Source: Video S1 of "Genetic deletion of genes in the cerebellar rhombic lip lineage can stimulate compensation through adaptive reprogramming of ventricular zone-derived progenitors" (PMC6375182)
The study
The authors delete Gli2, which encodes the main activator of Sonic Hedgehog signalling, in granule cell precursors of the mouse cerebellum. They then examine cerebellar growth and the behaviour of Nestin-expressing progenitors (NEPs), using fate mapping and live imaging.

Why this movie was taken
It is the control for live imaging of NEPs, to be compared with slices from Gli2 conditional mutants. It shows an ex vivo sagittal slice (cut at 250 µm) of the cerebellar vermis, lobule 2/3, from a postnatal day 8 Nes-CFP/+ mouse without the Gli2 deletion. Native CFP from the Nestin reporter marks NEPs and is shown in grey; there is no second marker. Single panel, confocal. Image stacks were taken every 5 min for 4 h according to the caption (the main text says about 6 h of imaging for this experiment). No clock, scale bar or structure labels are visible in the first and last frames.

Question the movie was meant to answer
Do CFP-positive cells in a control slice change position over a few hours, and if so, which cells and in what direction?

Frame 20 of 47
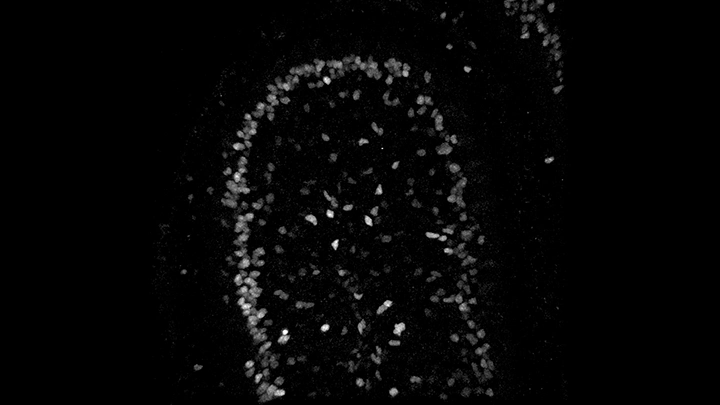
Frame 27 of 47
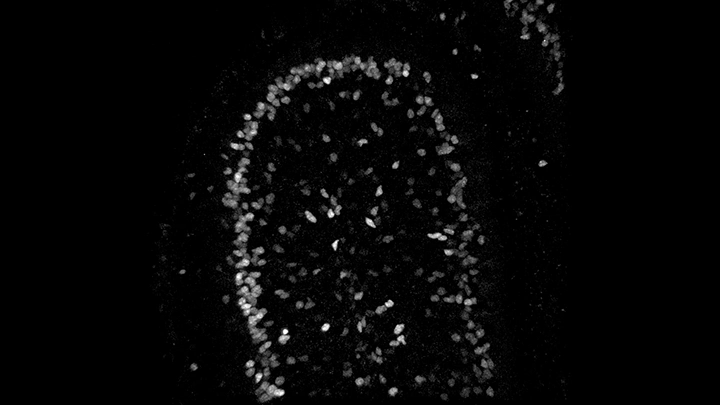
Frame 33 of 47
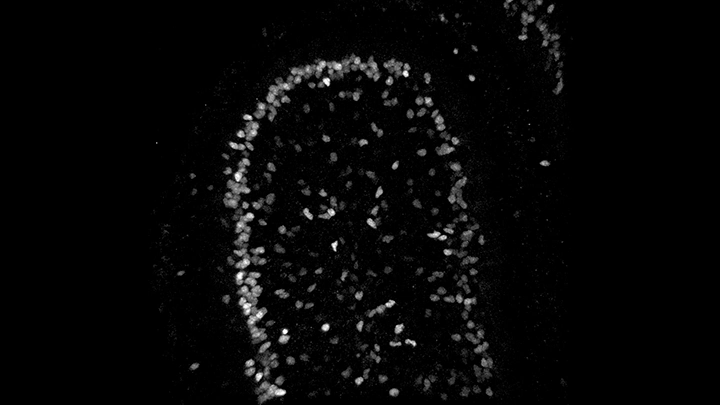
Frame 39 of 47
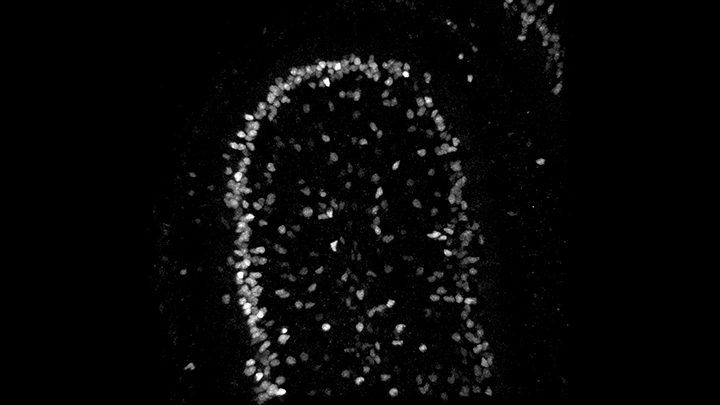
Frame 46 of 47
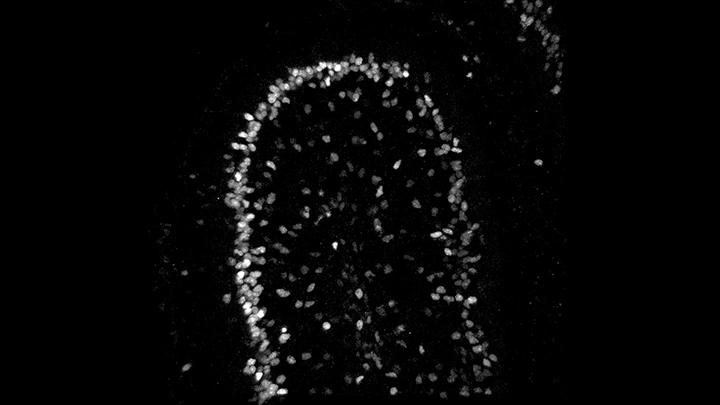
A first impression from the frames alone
A migrating CFP-positive core cell rounds up and divides; its daughters stay together. The frames show a bright elongated cell that had advanced toward the lobule tip. It folds near frame 35, is a dimmer even sphere at frames 37-40, and is two small bodies from about frame 42. The bodies lie roughly along the lobule axis and stay close to the end. Rounding followed by splitting is strong evidence for mitosis, so at least one mobile core cell is still cycling. That the daughters pause before migrating is a guess from one case.

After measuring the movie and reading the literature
One migrating progenitor rounds up and divides
In a slice of normal young mouse cerebellum, one labelled progenitor in the lobule core slides about 30 µm towards the tip, rounds up and splits into two nuclei, so this one mobile cell was still dividing.

The reader's event is real, for one cell. A bright elongated nucleus in the core of a control lobule glides about 29 px (about 30 µm by the bar of Fig. 6e) towards the lobule tip. It moved furthest of 21 core cells that could be tracked over the same frames; the next moved 9 px. Times assume 5 min per file frame, since only 29 of 47 images are distinct and held duplicates seem to stand in for missing ones.

At frame 35 the nucleus folds. By frame 37 it is a round, even, dimmer disc, and it stays so to frame 40. At frame 41 it is two lobes 10 px apart along the lobule axis, which compact into two nuclei at frame 42. Mitosis is the best reading. That the disc is nuclear CFP released when the envelope breaks down is inferred: there is no chromatin marker and there are no z-stacks.

Four more divisions were found: one here, two in Video S3 and a dim one in Video S2. The centre dims at rounding in 5 of 5. Swelling is clear in 3 of 5. Total signal is only roughly kept, falling 4-18% at that step and further in one S3 cell. My detector missed one division, so I give no rate.

Two wider ideas failed or stay open. The cell slows from about 20 to 6 px/h before dividing, but median speed of the tracked core cells falls as well (2.0 to 0.9 px/h), so the slowing may belong to the slice. Two other divided cells could be followed back and neither clearly migrated. Migration followed by division is therefore 1 of 5. Whether daughters pause is untested here; in Video S3 one pair stays together for about 2 h and another parts quickly.

The source paper plots this cell's path as an arrow in Fig. 6e, but the passages I read do not mention its division; Fig. 5 and Fig. S3 do not show it. The biology is expected: interneuron precursors are stated to divide in transit through the cerebellar white matter, neonatal NEPs take up EdU, and migrating astrocyte progenitors in cortex slices divide on the move. What is left is a clear live example in this reporter, of unknown lineage.

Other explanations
Two overlapping nuclei separating (3%): for, it is a projection, and bright core cells near x395 y330 merge and part. Against, that pair shows no sphere stage, while here one nucleus becomes one even disc and splits evenly in one frame. || Death with fragmentation (1-2%): for, the bodies dim at the end, the total signal is falling from f29, and scattered TUNEL particles lie in P8 control tissue (Fig. S3a; counts are for the EGL only). Against, the sphere is dimmer, not condensed; just two similar bodies form; a neighbour dims at the same time. || Focus, registration or encoding artefact (under 1%): for, duplicates and a late focus change exist. Against, sampled drift is 0.4 px or less and the sequence spans distinct images. || A nucleus turning end-on (under 1%): would give a smaller, brighter disc and no pair.

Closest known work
Nearest: PMC7082410 (opened, passages) says interneuron precursors in the nascent cerebellar white matter divide while in transit, crediting Zhang and Goldman. Same phenomenon and tissue; differs in having no live Nestin-CFP division. It also finds Pax2 cells very rarely phosphohistone H3 positive. || PMC8654303 (opened, passages): fate-mapped Ascl1+ and Hopx+ neonatal NEPs incorporate EdU; its live imaging is about migration. Same class of cell cycling; no single cell shown doing both in the passages read. || PMC9630450 (opened, passages): astrocyte progenitors in embryonic cortex slices divide while migrating and daughters keep moving; other region and age. || PMC3179506 (opened, passages): time-lapse divisions in postnatal dentate slices; other region. || PMC10805445 (opened, passages): cerebellar slices, no live division in the passages read. || Zhang and Goldman itself was not opened. Left as new: only a live example, 1 cell, in P8 Nestin-CFP cerebellum.

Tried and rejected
Slowing as a step before mitosis: dropped, because other core cells slow too. Perfect conservation of signal: dropped, because it falls 4-18% at rounding in 5 of 5 and further in S3 y272. Division rate: not claimed, because the matched filter ranked the known event first but missed the second main-movie division, and most other hits were static or turning nuclei. Four other Video S2 candidates (y281 x401, y358 x445, y344 x395, y302 x364) not counted, as no clean pair followed. S3 y272: the division is clear, but its link to the earlier nucleus has a jump of about 10 px, so its earlier track is uncertain. Daughter pause: the S3 y102 pair stays together to f41, about 2 h, while one y272 daughter leaves within a few frames, so no uniform pause.

